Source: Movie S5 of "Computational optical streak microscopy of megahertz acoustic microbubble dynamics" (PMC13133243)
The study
The authors built COSDUM, a label-free dark-field microscope that records a microsecond event in one snapshot and reconstructs it as a movie with a neural network. They use it to film gas-filled, lipid-shelled ultrasound contrast microbubbles, alone and near blood cells.

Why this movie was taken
It is one of the demonstrations in whole blood (species not stated). A perfluoropropane microbubble next to a red blood cell is driven by a 10-cycle, 1-MHz ultrasound pulse at 1 MPa. Single panel; colour is normalised dark-field intensity, not a stain: black at 0, through blue and green to white at 0.5, then orange and red to black again at 1. About 6 million frames per second (0.17 µs apart), clock 0.17 to 12.50 µs. No scale bar; the system's full field is 14.85 µm wide, but the crop is not stated. Nothing is labelled in the frames.

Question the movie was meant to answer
How do the microbubble and the neighbouring cell behave, in size, shape and position, while ultrasound is applied?

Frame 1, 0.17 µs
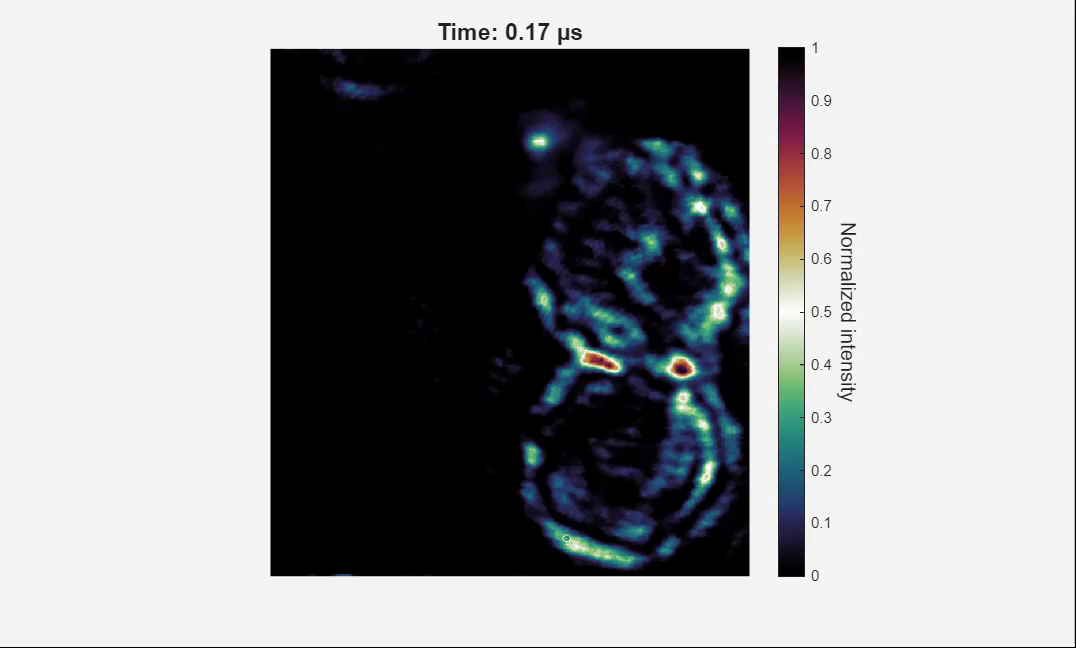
A gas bubble and a blood cell are about to share the same sound field. The microbubble is a perfluoropropane core in a thin lipid shell. Its gas is highly compressible, so it should swell at low pressure and shrink at high pressure, about once per microsecond at 1 MHz. A red cell is nearly incompressible: haemoglobin solution inside a lipid bilayer backed by a spectrin network, which bends and shears easily but tolerates only a few percent of area stretch. The experiment asks whether the bubble's pulsation, and the flow it drives, pushes, dents or drags the cell within ten cycles, each sampled about six times.

At this moment two rounded bodies touch, their edges outlined where refractive index changes scatter light. If the view spans nearly the full field, each is roughly 6–7 µm wide, red-cell sized; the lower one's nested inner arc could be a dimple rim. Neither is obviously the bubble. The compact scatterer beside the upper body is one candidate; the two intense spots at the contact are another, either as glints from a bubble lodged there or simply from closely apposed membranes. Both outlines are intact and rounded, but one frame cannot show whether the pulse has arrived. Motion at the drive rhythm should help identify the bubble.

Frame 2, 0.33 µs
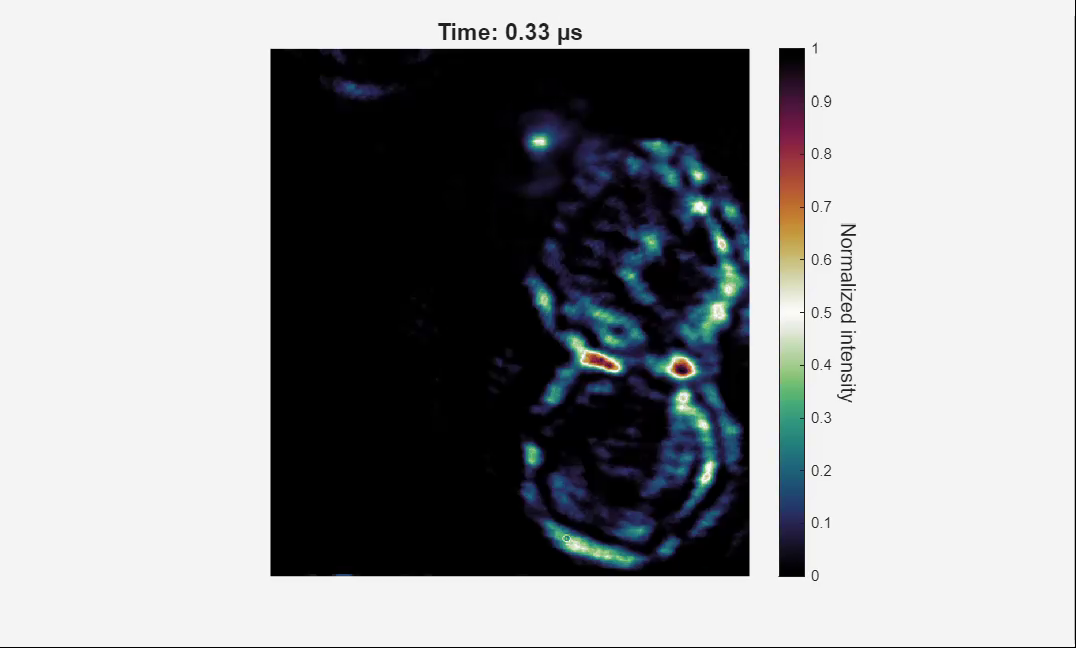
Neither the cell nor any candidate bubble visibly responds in this sixth of an acoustic cycle. Both rounded bodies keep their outlines, their contact and its two intense scattering spots, and the compact scatterer beside the upper body neither swells nor shifts.

For a cell left alone this is expected, because diffusion and shape relaxation of a red cell are negligible over 0.17 µs. A bubble is different. In other work, micrometre-sized bubbles driven near 1 MPa have walls moving at metres per second or more, enough for a visible change between frames. The stillness therefore suggests that the pulse has probably not yet reached this spot, or that its pressure is still low. A bubble caught near a turning point of its oscillation, or held stiff by its shell or close neighbours, is less likely but not excluded. This pair of frames serves as a provisional resting baseline; the bubble's identity remains open.

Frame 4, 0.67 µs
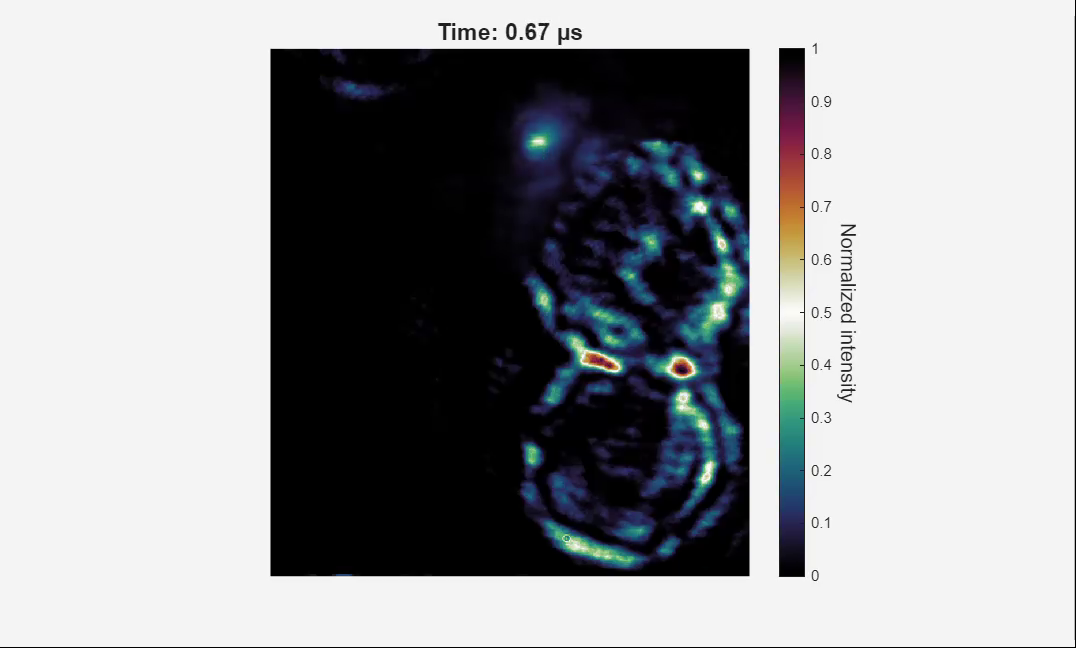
The compact scatterer beside the upper cell is probably the microbubble, and it seems to be starting to swell. Over two successive steps, a third of an acoustic cycle, its diffuse halo brightens and broadens around a nearly unchanged central glint, while faint scatter spreads along the neighbouring cell's flank. This would fit the pulse's first low-pressure phase: the perfluoropropane expands, stretching the lipid shell and pushing plasma outward. No sharp wall is visible, though, so defocus or reconstruction blur could also widen the halo; a contraction within the next half-cycle would be stronger evidence.

The two intense contact spots stay constant, which weakens the idea of a bubble lodged there and favours glints between closely apposed membranes. Both large bodies are then probably red cells. Neither dents nor shifts, even at the edge nearest the scatterer, so any flow from this first expansion is still too small or brief to displace the cell visibly.

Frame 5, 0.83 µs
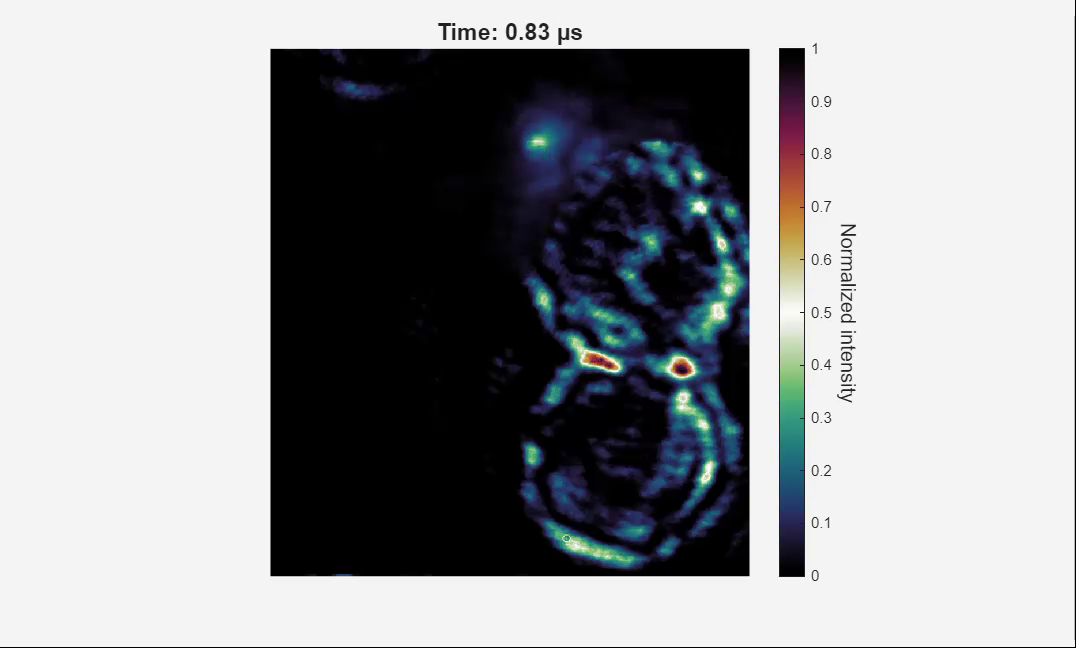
The presumed microbubble is probably still expanding, but only slightly. Its halo spreads a little further, toward the upper cell and along its flank, while the central glint stays in place and dims slightly. This is the third successive small step in the same direction, which makes random flicker less likely. The broadening has now lasted about half an acoustic cycle, as long as one low-pressure phase at 1 MHz. Inertia of the surrounding plasma could carry the expansion past that phase, so the turn to contraction should come soon. If the halo only keeps spreading, a slow change in focus or a reconstruction effect becomes more likely.

Both presumed red cells keep their outlines, internal scatter and bright contact spots. Any outward flow from the bubble has therefore not visibly dented the nearest membrane or shifted the cell, as expected if the wall has moved only slightly.

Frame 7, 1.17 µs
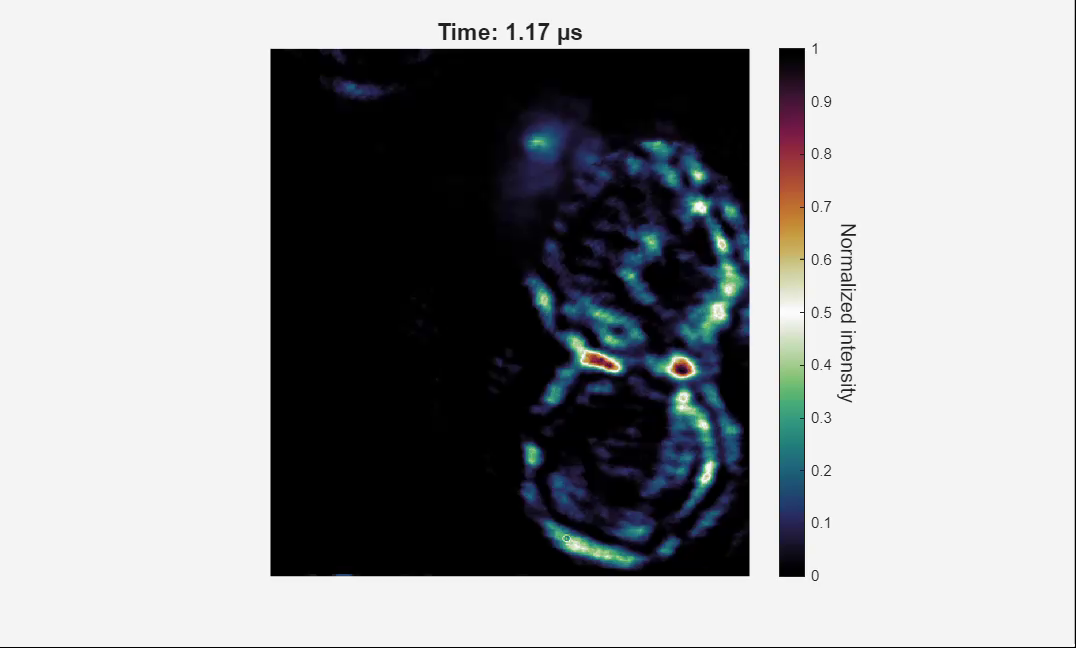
The presumed microbubble has probably turned from expansion to contraction. Its halo was widest at about 0.83 µs and draws inward by 1.17 µs, losing more than a third of its area, while the faint scatter over the cell's top and far down its flank recedes. What remains gathers between the glint and the cell's near shoulder.

A rise over about 0.5 µs followed by a fall is what one low-pressure phase and the pressure rise after it should produce: the perfluoropropane expands, then rising pressure and the returning plasma push it back. This strengthens my reading of a first expansion, because slow defocus would keep spreading the scatter. The halo is still about twice its resting area, so the contraction is incomplete or still under way.

The central glint behaves differently: it dims by roughly a quarter in place and does not brighten as the halo shrinks, so its brightness does not simply follow bubble size.

Both presumed red cells keep their outlines, internal pattern and contact. This weak first pulsation has not visibly bent or moved the neighbouring membrane.

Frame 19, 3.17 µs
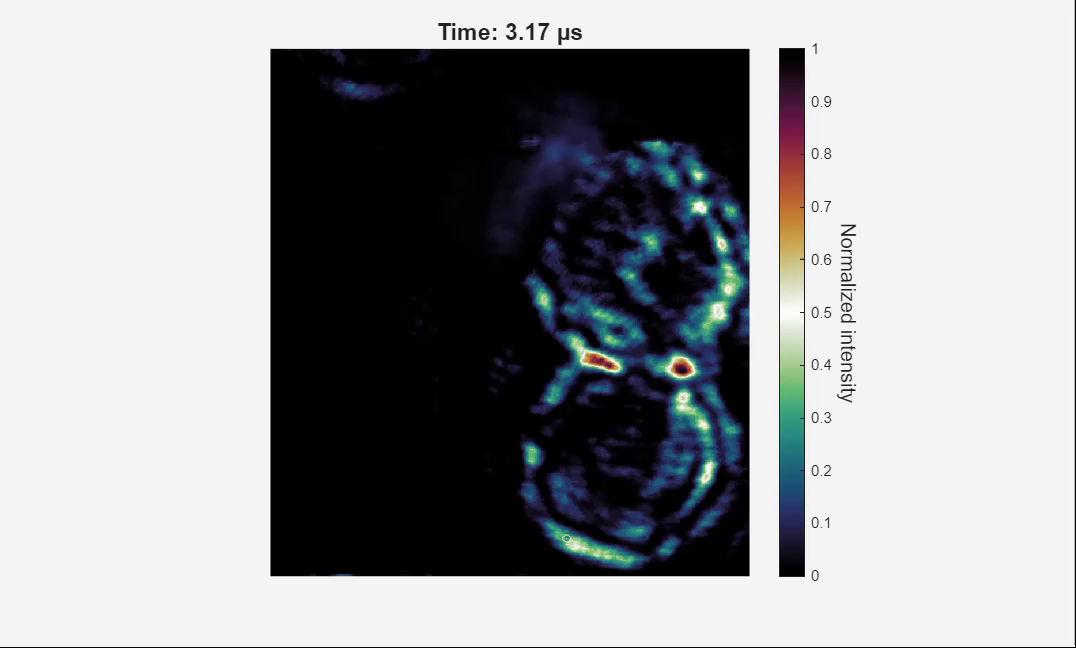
The compact scatterer is the microbubble, now pulsing strongly with the sound field. From 1.17 µs it swells into a broad, mostly filled patch that peaks near 1.67 µs at almost three times its starting area, then falls to about a quarter of that peak by 2.17 µs. It swells again by 2.50 µs into a diffuse, hollow outline about as wide as a red cell, shrinks to a faint patch by 3.00 µs and is regrowing here. Peaks and troughs come 0.8–1.0 µs apart, close to the period of the 1-MHz drive. Low pressure lets the perfluoropropane expand, and rising pressure with plasma inertia drives it back.

The swollen bubble is lopsided, with a flattened side along the upper cell and a lobe at each end. The lobes are slightly out of step: the flank lobe is brightest at 2.50 µs, the lobe over the cell's top at 2.67 µs, and the top lobe is still clear at 2.83 µs when the flank lobe has gone. The cell probably obstructs flow on that side. The original glint has faded to less than a third of its brightness, perhaps because the bubble has moved, left focus or strained its shell.

Both red cells keep their outlines and contact, with no lasting dent or shift. The bubble may lie partly above or below the focal plane, or the reconstruction may suppress small cell motions.

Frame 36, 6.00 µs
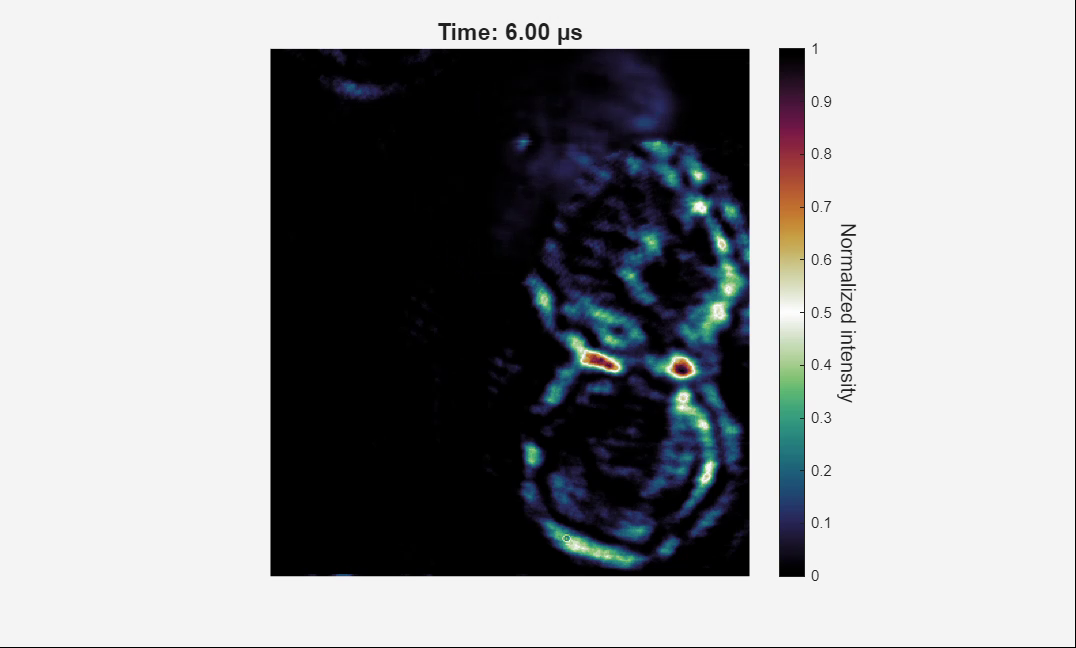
The microbubble keeps pulsing at the drive rhythm, with further swellings near 3.50, 4.50 and 5.67 µs, and the lag between its two ends recurs in each of them. In the latest cycle it regrows from weak scatter at 5.00–5.17 µs into a broad, hollow crescent around the cell's shoulder by 5.50 µs, when the flank end is brightest. The flank end then fades first, while the end over the cell's top peaks at 5.67 µs and is still fading at 6.00 µs.

That lag implies non-spherical motion, probably because the cell obstructs flow on one side. Gas sloshing along the cell, or two fragments pulsing out of phase, could look similar in this defocused view. Both ends scatter more strongly than they did around 2.50 µs although the outline is hardly larger, so more of the gas's scatter now comes from the ends.

A weak point scatterer holds still through this cycle and does not swell or shrink with the gas, so the glint may be shell debris or reconstruction residue, and is a poor gauge of bubble size.

Neither red cell shows a lasting dent, shift or loss of contact, though brief or out-of-plane strain could be missed.

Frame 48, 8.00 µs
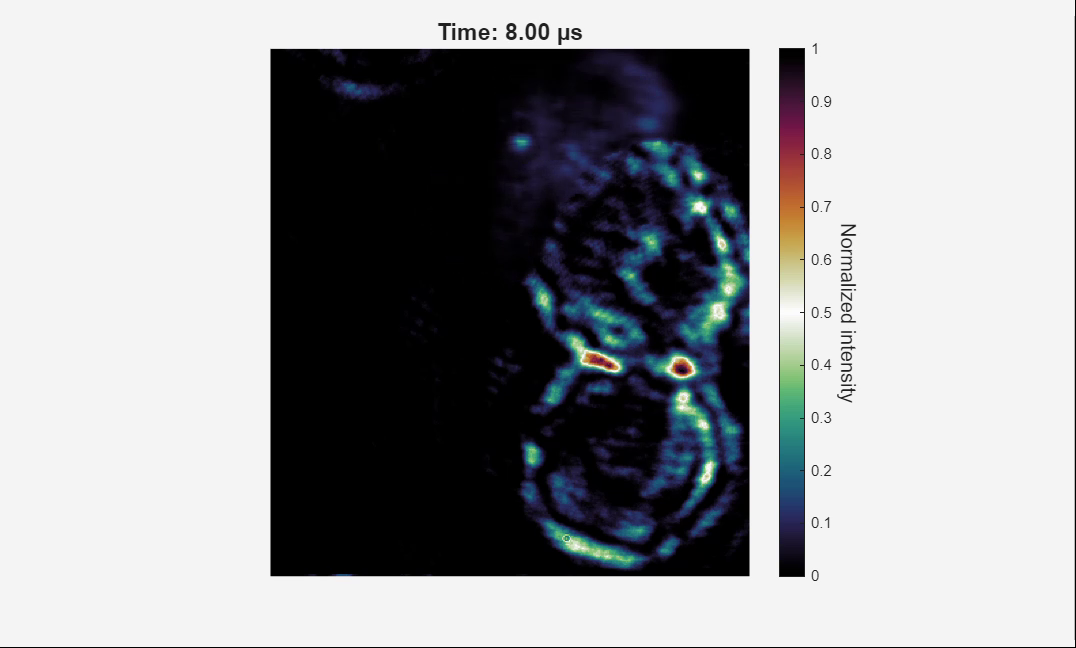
The microbubble has settled into a repeating, lopsided pulsation: two acoustic cycles later it is back in almost the same state. From weak scatter near 7.17 µs it swells around the red cell's shoulder into a hollow crescent by 7.50 µs. The flank end peaks first and fades, while the end over the cell's top peaks at about 7.67 µs and is still fading at 8.00 µs.

The same end leads in the same order again, so this looks like a motion locked to the drive and probably set by the cell's obstruction. Two fragments at fixed positions remain possible, and streak reconstruction could mimic some of the lag. Nothing suggests that the gas is dissolving or being pushed away.

The point scatterer has brightened since 6.00 µs but stays steady and still throughout this pulsation, so it is still a poor gauge of bubble size.

Both red cells keep their outlines and contact. Repeated pulsation has produced no visible cumulative deformation or displacement.

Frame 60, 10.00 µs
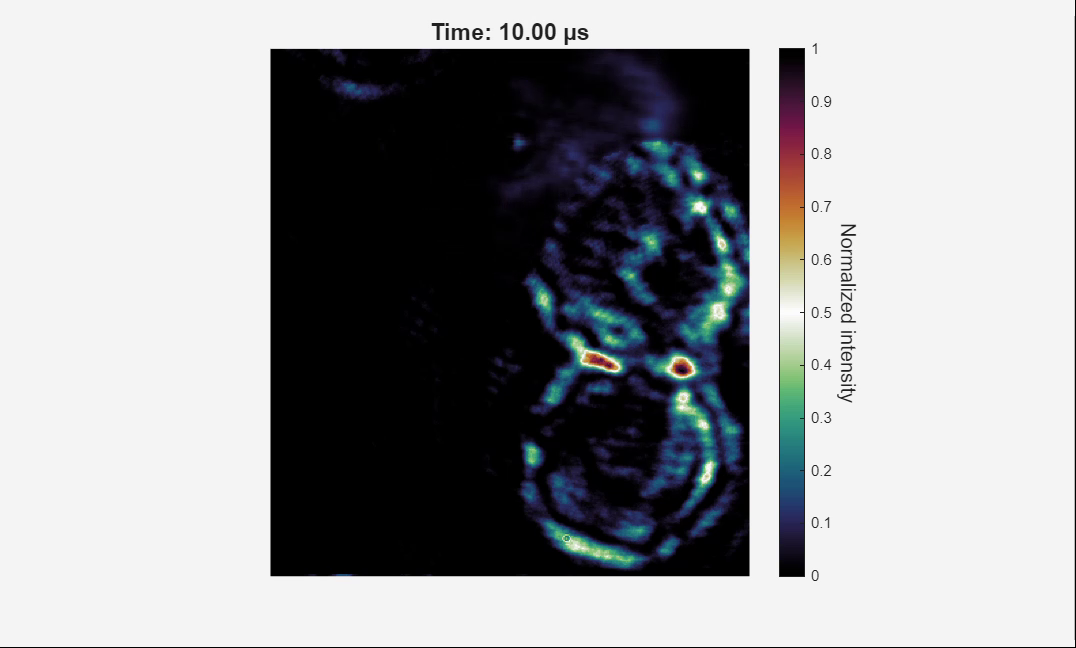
The microbubble is still driven and still pulses lopsidedly, but its swelling has begun to weaken: the latest one covers about an eighth less area than that of 7.67 µs. From weak scatter at 9.17 µs it spreads around the red cell's shoulder within one frame, then opens into a hollow crescent by 9.50 µs. The flank end collapses abruptly between 9.67 and 9.83 µs, while the end over the cell's top is brightest then and fades more gradually. Gas and plasma probably move freely along the open flank but more slowly over the top, though two fragments out of phase would still fit.

The weakening is greatest at the flank end, and flank scatter has drawn back to a faint oblique edge by 10.00 µs. The swelling near 8.50 µs was intermediate, so this looks like a trend. Gas or shell loss, a small rearrangement or falling drive pressure could explain it. The point scatterer has also dimmed without moving.

Both red cells keep their outlines and contact. Their membranes have either recovered after each cycle or strained too little to register here.

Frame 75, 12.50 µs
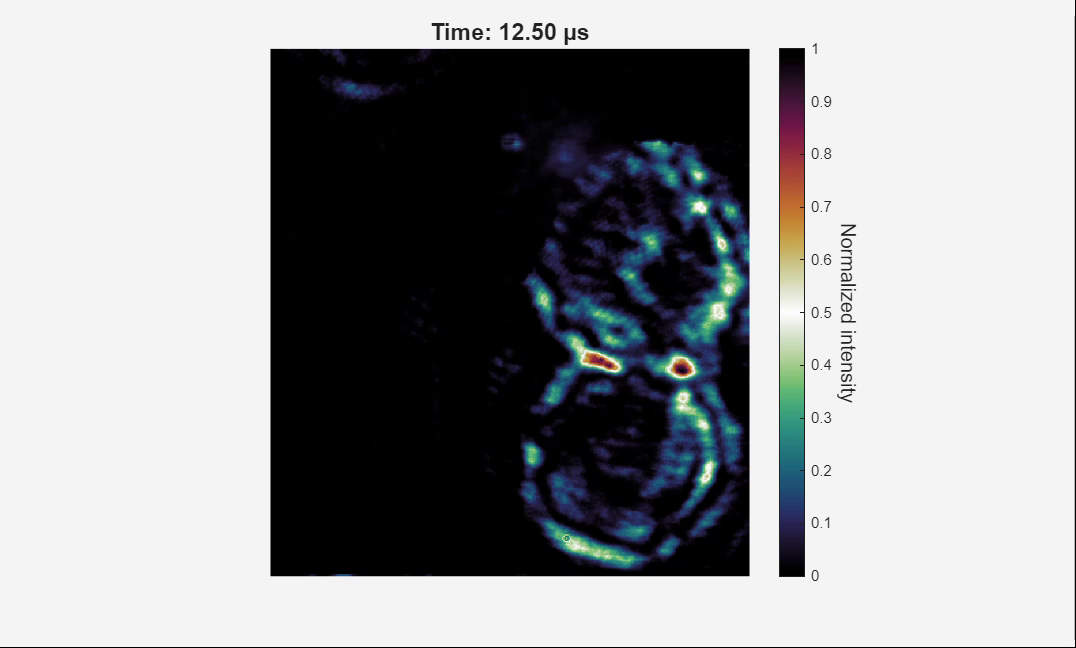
The microbubble's large pulsation dies down, probably because the ten-cycle pulse is ending and the bubble rings down as viscous plasma and its shell dissipate energy. It makes one more lopsided swelling: a weaker crescent peaks near 10.50 µs, its flank end leading, and its top end lingers to 10.83 µs. The next is a single patch over the red cell's shoulder that peaks near 11.33 µs at about 40% of that area and shrinks to a faint remnant by 11.83 µs. The last swells only slightly, peaks near 12.17 µs and fades by 12.50 µs. These final peaks are about 0.83 µs apart, perhaps free oscillation slightly faster than the drive, though coarse sampling and two weak cycles cannot establish a new period.

The two out-of-step ends give way to a single centre. That fits one distorted bubble better than separate fragments, although fragments that rejoined would look the same. Gas remains at the shoulder, though some may have been lost. The neighbouring point scatterer has widened slightly, so debris or a tiny fragment remains possible.

Both red cells end with their outlines and contact unchanged. Their fine texture is so constant that the reconstruction may be hiding small strains.

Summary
Ultrasound drives a gas microbubble whose perfluoropropane core expands at low pressure and is recompressed by rising pressure and plasma inertia. Two probable red cells, nearly incompressible, sit beside it. The bubble begins as a compact scatterer by the upper cell. It makes one weak swelling that peaks near 0.83 µs and contracts by 1.17 µs, then ten large swellings from 1.67 to 10.50 µs, about 1 µs apart. The swelling of 1.67 µs is a filled patch; from 2.50 µs the bubble swells as a hollow crescent around the cell's shoulder, its flank end leading its top end every time. The swellings are largest near 7.67 µs and weaken from about 9.50 µs. The large pulsation then gives way to two small swellings of a single patch, near 11.33 and 12.17 µs, and none is visible from 12.67 to 14.00 µs. The rapid stop suggests strong damping once the drive ended. Both red cells keep their outlines, internal pattern and contact throughout.

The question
Partly answered. The microbubble's size and shape changes are clear: it pulses near the 1-MHz drive, lopsidedly, and reaches about the width of a red cell. Its true diameter is unmeasurable because its wall is blurred, the edge of the view cuts off the swollen bubble and the scale is unknown. Its position is less certain: the final gas patch lies closer to the upper cell than the starting scatterer did, by about a tenth of a cell diameter. The cells show no change in size, shape or position; any lasting in-plane shift is well under one percent of a cell diameter. Out-of-plane strain, or small motion hidden by reconstruction, is not excluded. Such stillness is surprising beside a pulsating bubble: in other work, an adherent cell filmed at 5 million frames per second deformed within a microsecond, most strongly nearest the bubble [PMC10565720]. In the companion platelet recording the platelet's image does change, so the method can show cellular change.

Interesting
1. The bubble reaches nearly its full extent by its second swelling, yet its two ends keep brightening until about 7.5 µs. The gas may spread or flatten along the cell, or the lipid shell may soften or break. In brain microvessels, too, maximum expansion has grown over successive cycles [PMC11798480]. The pattern is clear, its cause uncertain. Recording the pressure waveform and comparing fresh with pre-insonified bubbles would separate these.

2. The gas hugs the cell's shoulder, scattering most strongly near its upper edge, and the flank end leads by about 0.24 µs, a quarter of a cycle. In the two companion recordings of isolated bubbles, opposite sides differ by at most about 0.06 µs, so streak reconstruction alone probably does not explain the lag. The cell may confine flow. I am fairly confident in the lag, less in the cause. Filming bubbles at varied distances from cells and from stiff beads, with a second viewing angle, would test it.

3. The point scatterer, still within single cycles, drifts slowly away from the cell by about a tenth of a cell diameter between 0.17 and 12.50 µs, while the gas ends nearer the cell, as if the starting object had separated in two. Shed shell or a fragment carried by streaming is possible; lipid shedding from strongly vibrating bubbles is known [PMC5501608]. My confidence is low: the drift along one image axis, with streaky residue, could be an artefact. Fluorescent shell lipid and a rotated streak direction would tell.

